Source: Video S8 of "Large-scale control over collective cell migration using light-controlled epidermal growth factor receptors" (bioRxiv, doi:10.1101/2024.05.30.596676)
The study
The authors use light-controlled signalling proteins in cultured human epithelial cell layers, shine patterned blue (450 nm) light on chosen regions, film the cells, and test which signalling pathways downstream of the receptor matter for cell behaviour.

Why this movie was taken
It compares two optogenetic tools under local light. Both panels show MCF10A human breast epithelial cells carrying ErkKTR-iRFP, a reporter of Erk kinase activity shown in greyscale: it sits mainly in the nucleus when Erk activity is low and moves to the cytoplasm when Erk is active. Left: cells also expressing OptoEGFR (light clusters the intracellular part of the EGF receptor). Right: cells also expressing OptoSOS (light directly activates Ras/Erk signalling). The white circle appears to mark the illuminated area, as in the paper's related movies. The printed clock (hh:mm after stimulation) runs from 00:00 to 16:00 over 97 frames, so about 10 min per frame. Scale bar 100 µm.

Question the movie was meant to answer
How do Erk reporter localisation and cell position change, inside and outside the circle, in each of the two cell lines?

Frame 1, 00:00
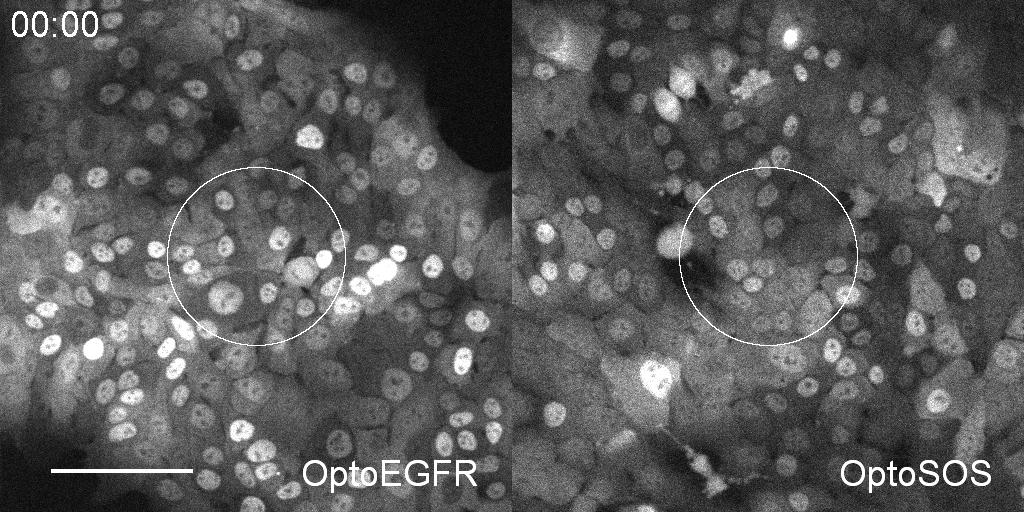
These are two MCF10A epithelial sheets in which neighbouring cells adhere to one another and can move collectively. When EGFR normally binds ligand, its intracellular tails phosphorylate one another and recruit adaptors, feeding SOS-Ras-Raf-MEK-Erk along with other branches such as PI3K, PLCγ and Src-family signalling. OptoEGFR starts at the receptor tail and can in principle engage all of these branches; OptoSOS enters at Ras, so it mainly tests the Erk arm. Active Erk phosphorylates ErkKTR, favouring its export from the nucleus. Lighting a roughly 125 µm disc therefore asks whether Erk rises only there or also in neighbours, and whether Erk activation is enough to move cells.

At time zero Erk activity is low in many cells: ErkKTR fills their nuclei, leaving dark nucleoli, both inside and outside the circle. This is clearest in the OptoEGFR sheet. The OptoSOS sheet is more mixed, with some cells showing nearly even nuclear and cytoplasmic signal, probably intermediate basal activity. Overall brightness varies with reporter expression, so the nuclear-to-cytoplasmic ratio is what reports Erk. Neither sheet shows a distinct response in the disc yet. The OptoEGFR sheet has a free edge nearby, and the OptoSOS sheet has a small dark gap beside the circle; both could influence movement independently of light.

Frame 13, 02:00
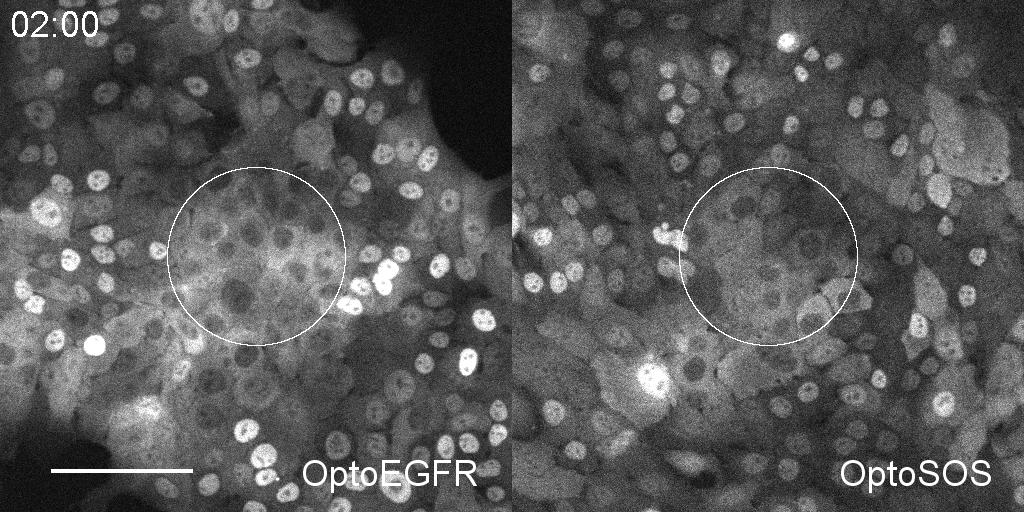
Both sheets switch on Erk inside the disc, OptoSOS by 01:10 and OptoEGFR by 01:20: ErkKTR leaves the nuclei, which turn darker than the cytoplasm. The first hour shows no disc response, and because this reporter normally responds within minutes, effective illumination probably began near 01:00 despite the clock's description.

OptoEGFR cells outside the light activate too, but not all as a relay from it. Near the lower-left gap, nuclei 60–85 µm beyond the rim clear at 00:40–00:50, before the disc responds; their neighbours follow, and cells closer to the disc clear between 01:20 and 02:00. This part is a spontaneous or edge-born Erk wave that meets the lit zone. Nuclei hugging the rim, including one left of the disc, clear after the lit cells do, so released ligand or mechanical pulling could act there. A reporter-rich cell just above the disc clears between 01:40 and 02:00, while the cluster at the right rim stays nuclear.

OptoSOS activation stays mostly in the disc; a cell about 30 µm below it was already depleted before the disc switched on. The adjacent gap closed before activation as a rounded cell divided and its daughters spread, so that movement was not light-driven. Neither sheet shows collective migration yet.

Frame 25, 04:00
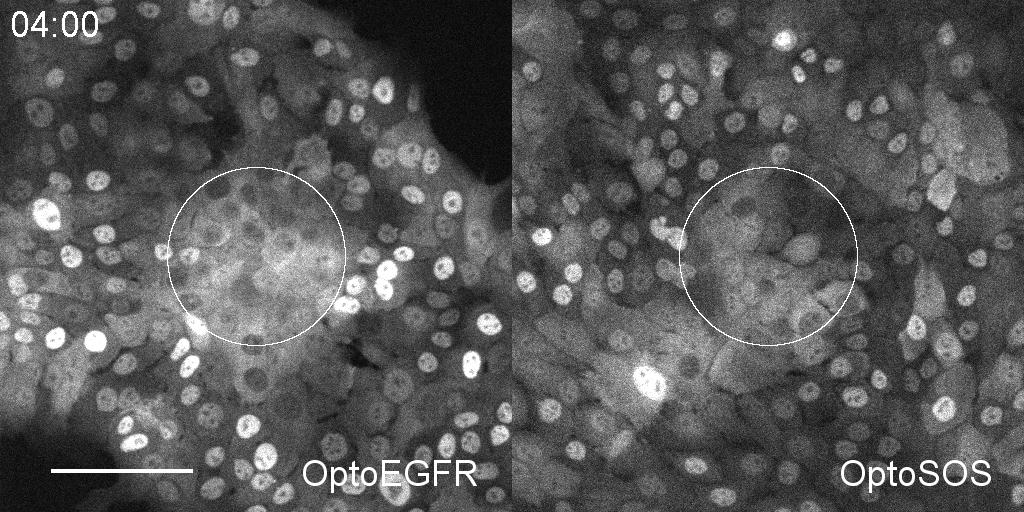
Erk activity is now sustained where light keeps driving it and falls again in the lower-left unlit wave. In the OptoEGFR sheet, most nuclei in the disc stay depleted of ErkKTR. The unlit cells toward the lower-left gap, which had cleared by 02:00, regain nuclear reporter from about 02:20, and most have it by 03:00. Their Erk response was therefore a pulse, probably ended by phosphatases and negative feedback. Not all unlit activity is brief: the cell just above the disc that cleared by 02:00 still has little nuclear reporter.

OptoEGFR cells also show the first mechanical change. Nuclei within about 80 µm of the rim, which had no net radial movement in the first two hours, now drift inward at roughly 1 µm/h. One cell at the lower-left rim stretches along the border and brightens from 03:00, and a narrow gap opens beyond the lower-right rim. Tension toward the disc or slow crawling could explain these, though individual shifts are only a few micrometres.

OptoSOS cells also keep Erk active in the disc, without inward movement around it. One disc cell rounds up at 04:00, its reporter filling a compact oval, possibly as it enters mitosis. So far, Erk activity alone has not moved this sheet.

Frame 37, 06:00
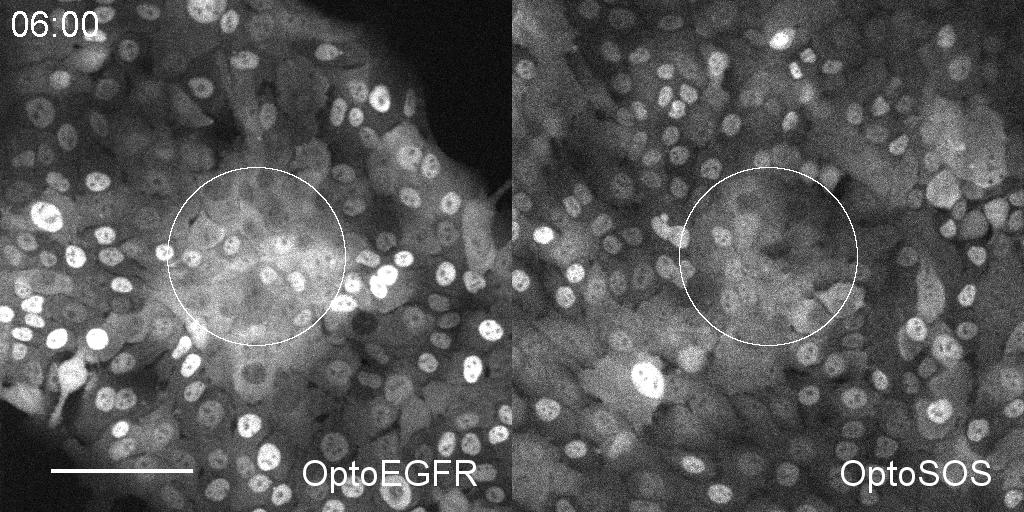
Light-driven Erk signalling is adapting cell by cell. In the OptoEGFR disc, several scattered nuclei refill with ErkKTR in place, starting around 04:40 and becoming obvious by 05:20, while their neighbours stay depleted. Several OptoSOS disc nuclei also drift back toward even or nuclear reporter. Since OptoSOS bypasses the receptor, negative feedback or phosphatases at or below Ras could explain both, though uneven tool expression or weaker light delivery is possible. This qualifies the sustained activity seen at 04:00.

OptoEGFR cells outside the light continue a slow inward drift, well under 1 µm/h, too small to see in any one cell. The conspicuous change is elsewhere: at the lower-left free edge a cell withdraws its spread body from 05:00 and becomes compact, with a thin tail still anchored toward the gap, probably rounding for mitosis on a retraction fibre. Its neighbour's margin retracts by 06:00. The lower-right gap has closed, so it did not mark lasting tension.

The rounded OptoSOS disc cell divides: it elongates by 04:50 and is two compact bodies at 05:00, which flatten among their neighbours by 05:40. A second OptoSOS cell, just below the disc and long depleted of nuclear reporter, rounds by 06:00.

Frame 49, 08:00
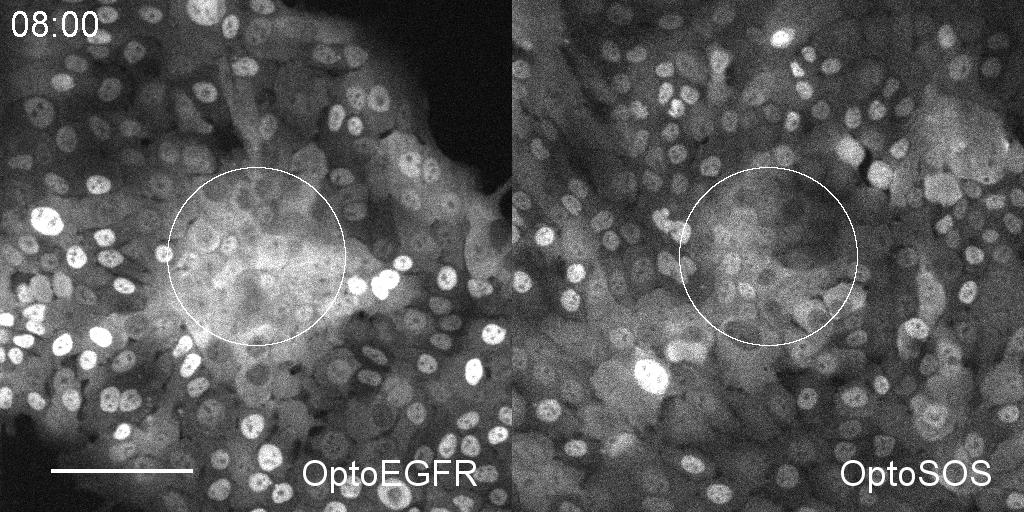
Cell division drives the most visible shape changes now. In the OptoEGFR sheet, the compact, tailed cell near the lower-left gap is two bodies by 06:30, and its daughters respread and regain nuclear ErkKTR by 08:00. A second cell, left of the disc, rounds by 07:20 and splits at 07:50. That cell had a depleted nucleus before it rounded, so unlit cells divide too, and some nuclear loss of reporter here may accompany the approach to mitosis rather than a relayed Erk signal.

Inside the OptoEGFR disc, several refilled nuclei lose contrast again as cytoplasmic signal rises, suggesting Erk reactivates under continuing light. Cells packing more thickly could add to this brightening. Narrow gaps open beside stretched cells below the disc around 07:20–07:40, then largely close, perhaps reflecting passing tension. Beneath these local events, nuclei around the disc keep creeping inward at about 0.6 µm/h.

OptoSOS disc cells remain mixed, several with visible nuclear reporter, and the surrounding nuclei show no net convergence. The rounded cell just below the disc divides by 06:50, its daughters staying bright and compact. Beyond the upper-right rim, two cells round up and draw apart from 07:30, probably preparing to divide.

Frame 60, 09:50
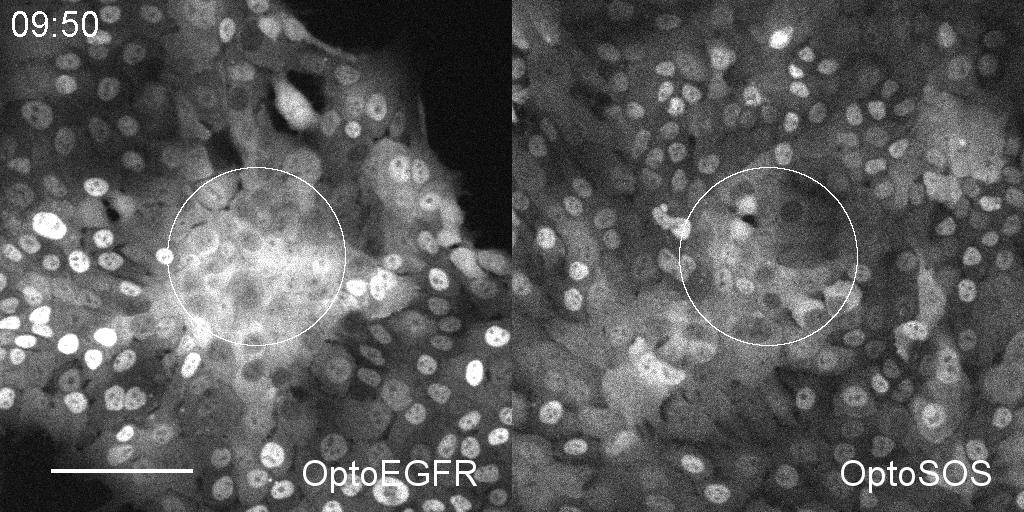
OptoEGFR cells are now moving collectively toward the light, slowly. Between 08:00 and 10:00 about 70% of tracked nuclei within 80 µm of the rim move inward, averaging about 1.2 µm/h, and the free margin up and right of the disc retreats toward it, leaving a thin strand, probably a retraction fibre. Actomyosin pulling by lit cells or crawling by their neighbours could produce this.

Division exaggerates the retreat. One margin cell pulls in its broad body from 08:40, becomes a narrow, tailed cell and splits at 09:40; another on the upper margin rounds from 08:50 and splits by 09:50. A large unlit cell above the disc shows a depleted nucleus at 09:00, rounds sharply after 09:10 and opens a gap around itself.

Disc cells remain largely Erk-active. Nuclei hugging the right and lower-left rims lose ErkKTR contrast, suggesting another local relay or recruitment.

OptoSOS cells show no such flow. The two rounded cells beyond the upper-right rim divide at 08:20–08:40, and their gap closes as daughters spread. A disc cell rounds from 08:40 and divides at 09:40, leaving a small hole between its daughters. About 55 µm outside, a large cell's intense nuclear reporter partly disperses, probably a modest spontaneous Erk rise.

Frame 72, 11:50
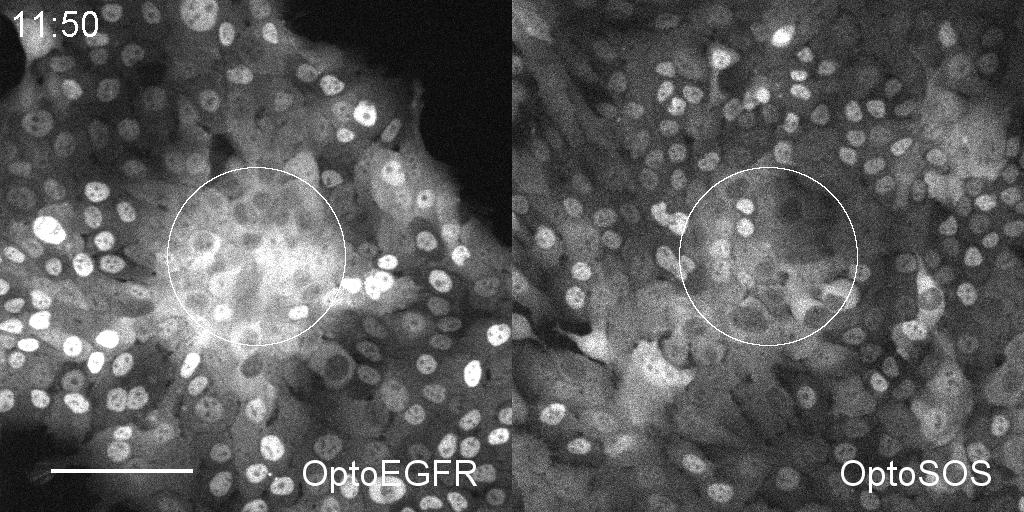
OptoEGFR cells keep flowing toward the light while divided cells respread. Nuclei out to about 80 µm from the rim move inward at a little over 1 µm/h, most of them in the same sense, and the free margin continues to recede after its rounded cells have flattened, so mitosis alone does not explain the retreat. Above the disc, the rounded cell is two by 10:20; its daughters flatten and the hole is nearly sealed by 11:10. Along the right-hand margin the two daughters of the earlier division respread, with close, reporter-rich nuclei, and the retraction-fibre-like strand persists.

Most OptoEGFR disc cells keep Erk active, but two nuclei in the lower disc refill with ErkKTR, so adaptation is still cell by cell. Nuclei at the right rim and in the unlit edge region hold strong nuclear reporter, so relayed activity remains limited.

In the OptoSOS disc, the hole closes by 10:50 between the two sister cells. Both nuclei are small and rich in ErkKTR despite the light, suggesting low Erk activity after mitosis. Above the disc, a cell breaks into bright fragments, probably apoptosis; at lower left, a late gap opens beside a contracting cell. Surrounding OptoSOS nuclei show no net movement toward the light.

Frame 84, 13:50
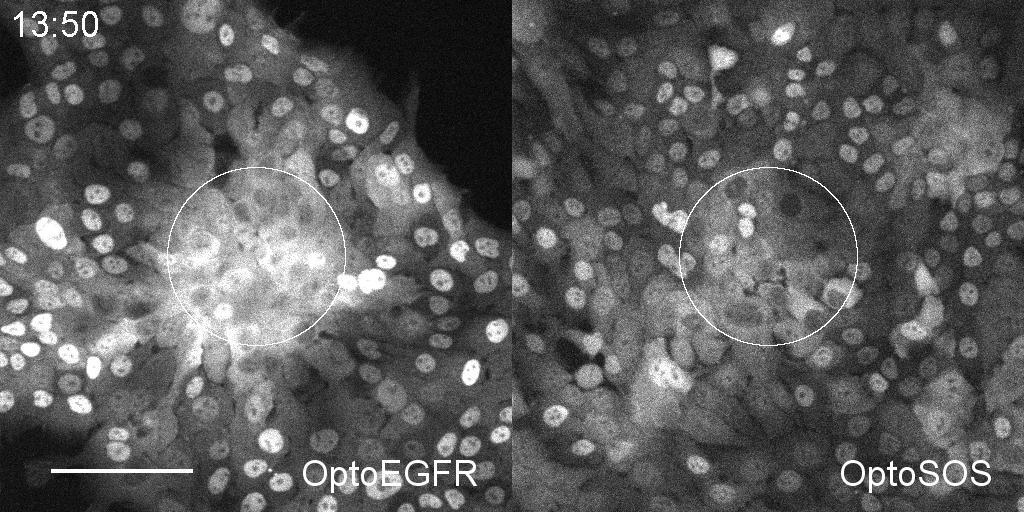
OptoEGFR cells now visibly reorganise toward the light as the slow inward flow continues. Below and lower left of the disc, unlit cells that had been broad stretch into spokes pointing at it between about 13:00 and 13:50, with narrow gaps between them. Their radial alignment suggests that they are crawling inward or being pulled by contractile lit cells. The disc looks more crowded and brighter. Nuclei within 80 µm of the rim move inward at about 0.8 µm/h on average, unevenly: those up and left of the disc, toward the free margin, move fastest, while some neighbours hold position. Along that margin cells put out thin projections, but the edge as a whole keeps receding toward the disc.

Erk reactivates in one disc cell: the lower-right nucleus that refilled with ErkKTR loses contrast by 13:30. The right-rim cluster stays nuclear.

OptoSOS cells show no such alignment or flow. Jagged gaps appear between lit cells by 12:30 and persist, perhaps from loosened junctions or local contraction. The disc's two sister nuclei keep their reporter. Right of the disc, a cell rounds and leaves two compact bodies by 13:10, probably daughters.

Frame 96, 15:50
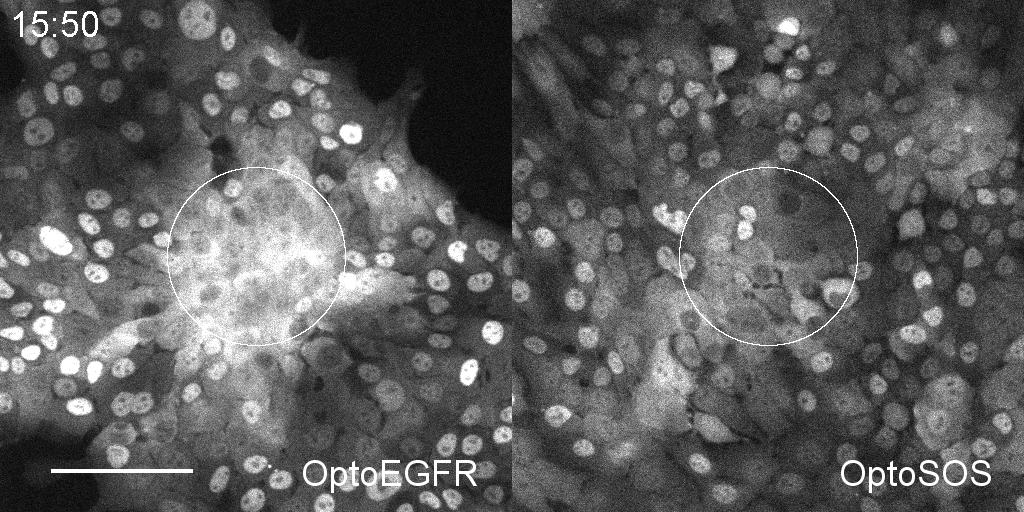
OptoEGFR cells keep converging on the light, and some unlit neighbours switch on Erk. Nuclei around the disc move inward at about 1.2 µm/h, and the free margin has drawn 15–30 µm closer to the disc since 08:00, bowing inward on either side of the old strand, whose base widens into a web. The spokes below the disc shorten and their gaps close by 15:10, so part of that alignment was transient. At lower left a long cell with reporter-rich cytoplasm still points at the rim.

A cell beyond the lower-right rim has an ErkKTR-depleted nucleus from 14:10, and one of the right-rim cluster loses nuclear contrast by 15:50 as its body fans outward. Some nuclei near the free margin also clear. Relay from lit cells is possible, but free-edge cells can activate Erk themselves. Two disc-rim nuclei turn reporter-rich, so Erk is still uneven under light.

OptoSOS cells show no gathering. Their disc gaps and reporter-rich pair persist, while the lower-left rounded cell divides by 14:30 and that gap seals. Erk activation in this sheet has not reproduced the OptoEGFR flow, implicating other receptor branches, assuming comparable activation.

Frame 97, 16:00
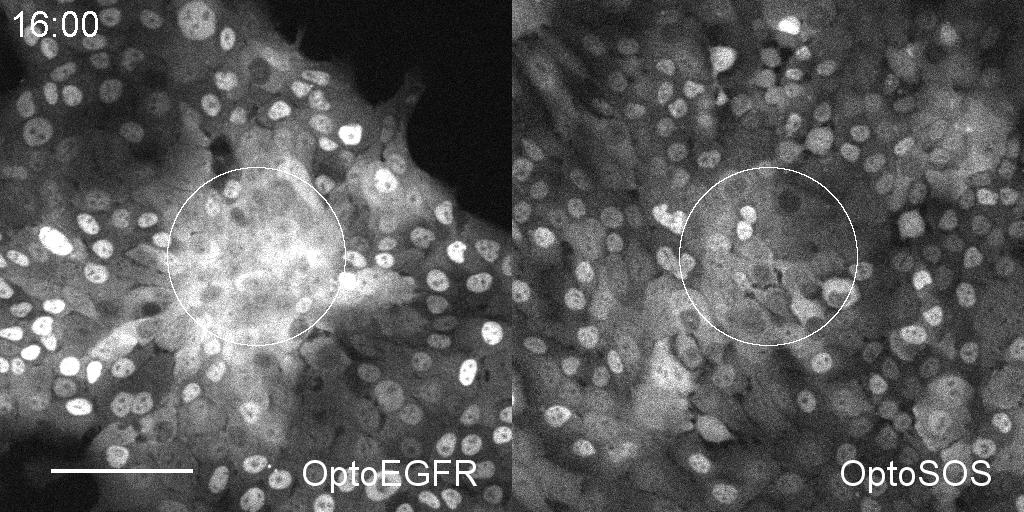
Unlit OptoEGFR cells are still switching Erk on at the end. Left of the disc, one nucleus about 50 µm beyond the rim loses most of its ErkKTR within these 10 minutes, and a fainter one farther out also blends into its cytoplasm. Nuclei nearer the rim keep their reporter, so this is not a simple advancing front; patchy ligand relay or spontaneous pulses could explain it. Two ErkKTR-depleted cells also sit just outside the lower-left rim, beside the long cell pointing inward.

Neither sheet visibly moves over this interval. OptoEGFR cells end crowded and mostly Erk-active in the light, with some neighbours oriented toward them, fitting gradual, uneven gathering. OptoSOS cells end with mixed Erk activity, the reporter-rich pair and persistent gaps, but no gathering. Receptor branches beyond Ras/Erk are therefore probably needed for inward rearrangement, although OptoSOS's weaker or less sustained Erk response in some cells means this comparison alone cannot settle it.

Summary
OptoEGFR starts signalling at the receptor tail and can feed Ras/Erk and other branches such as PI3K and Src; OptoSOS enters at Ras. At 00:00 ErkKTR fills many nuclei in both sheets, so Erk is mostly low. Lit cells export the reporter by 01:10 (OptoSOS) and 01:20 (OptoEGFR). A separate Erk pulse in unlit OptoEGFR cells near the lower-left gap starts at 00:40–00:50, before the disc responds, and mostly ends by 03:00. From about 04:10–04:40 scattered lit nuclei in both sheets refill, probably through negative feedback, though some OptoEGFR cells reactivate later.

OptoEGFR cells converge slowly. Nuclei within 80 µm of the rim show no net radial movement before 02:00, then move inward at about 0.6–1.2 µm/h to 16:00. The nearby free margin draws 15–30 µm closer from 08:00, and unlit cells below the disc stretch radially toward it at 13:00–13:50. Mitotic rounding and respreading cause many of the abrupt local shape changes, but not this steady flow. By 16:00 the disc is densely packed and mostly Erk-active. OptoSOS cells divide and open small disc gaps around 12:30, but never gather around the light.

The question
Largely answered. Inside the circle, ErkKTR leaves nuclei in both lines: nuclear-to-cytoplasmic ratio falls from about 1.5 to 0.8 in OptoEGFR and from 1.6 to about 0.9–1.0 in OptoSOS. OptoEGFR cells mostly stay depleted to 16:00, whereas OptoSOS cells become mixed. Outside, most nuclei keep their reporter; patchy clearing occurs in both sheets, some of it before the light response. For position, OptoEGFR neighbours move inward and the disc crowds, while OptoSOS neighbours show essentially no net movement after 04:00. A larger lit disc in another movie of the OptoEGFR line (Video S3), with no free edge in view, draws neighbours in faster, at roughly 3–7 µm/h, so the free edge here is not required. Erk activation at the OptoSOS level is therefore insufficient here, pointing to receptor branches beyond Ras/Erk. One field per line and OptoSOS's shallower response limit certainty; this movie does not identify the branch.

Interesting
1. Two OptoSOS disc cells, sisters from a division at 09:40, keep nuclear ErkKTR to 16:00 under light. Division may reset Ras/Erk sensitivity, or these cells may carry little tool. The state is clear; the cause is uncertain. Track many lit divisions while measuring OptoSOS level and membrane recruitment.

2. The unlit OptoEGFR pulse near the lower-left gap begins 60–85 µm outside the disc before the disc activates, so proximity to light is poor evidence of relay. In MCF10A sheets, dying cells can trigger Erk waves in neighbours (PMC11308913), though no dying cell was identified at this origin. Later unlit clearing, as at 16:00, could be relay or more such pulses; confidence in relay is low. Compare pulse rates with unlit sheets, then block ligand shedding, receptor kinase activity or myosin separately.

3. OptoEGFR disc signal rises about 70% from 01:00 to 16:00, against about 20% in OptoSOS. Inward flow and packing probably contribute, but the rise begins by 02:00, before convergence is evident, so rounder, taller lit cells or reporter accumulation may add to it. Image cell height with a membrane marker, track nuclei, and inhibit PI3K, Src or ROCK.

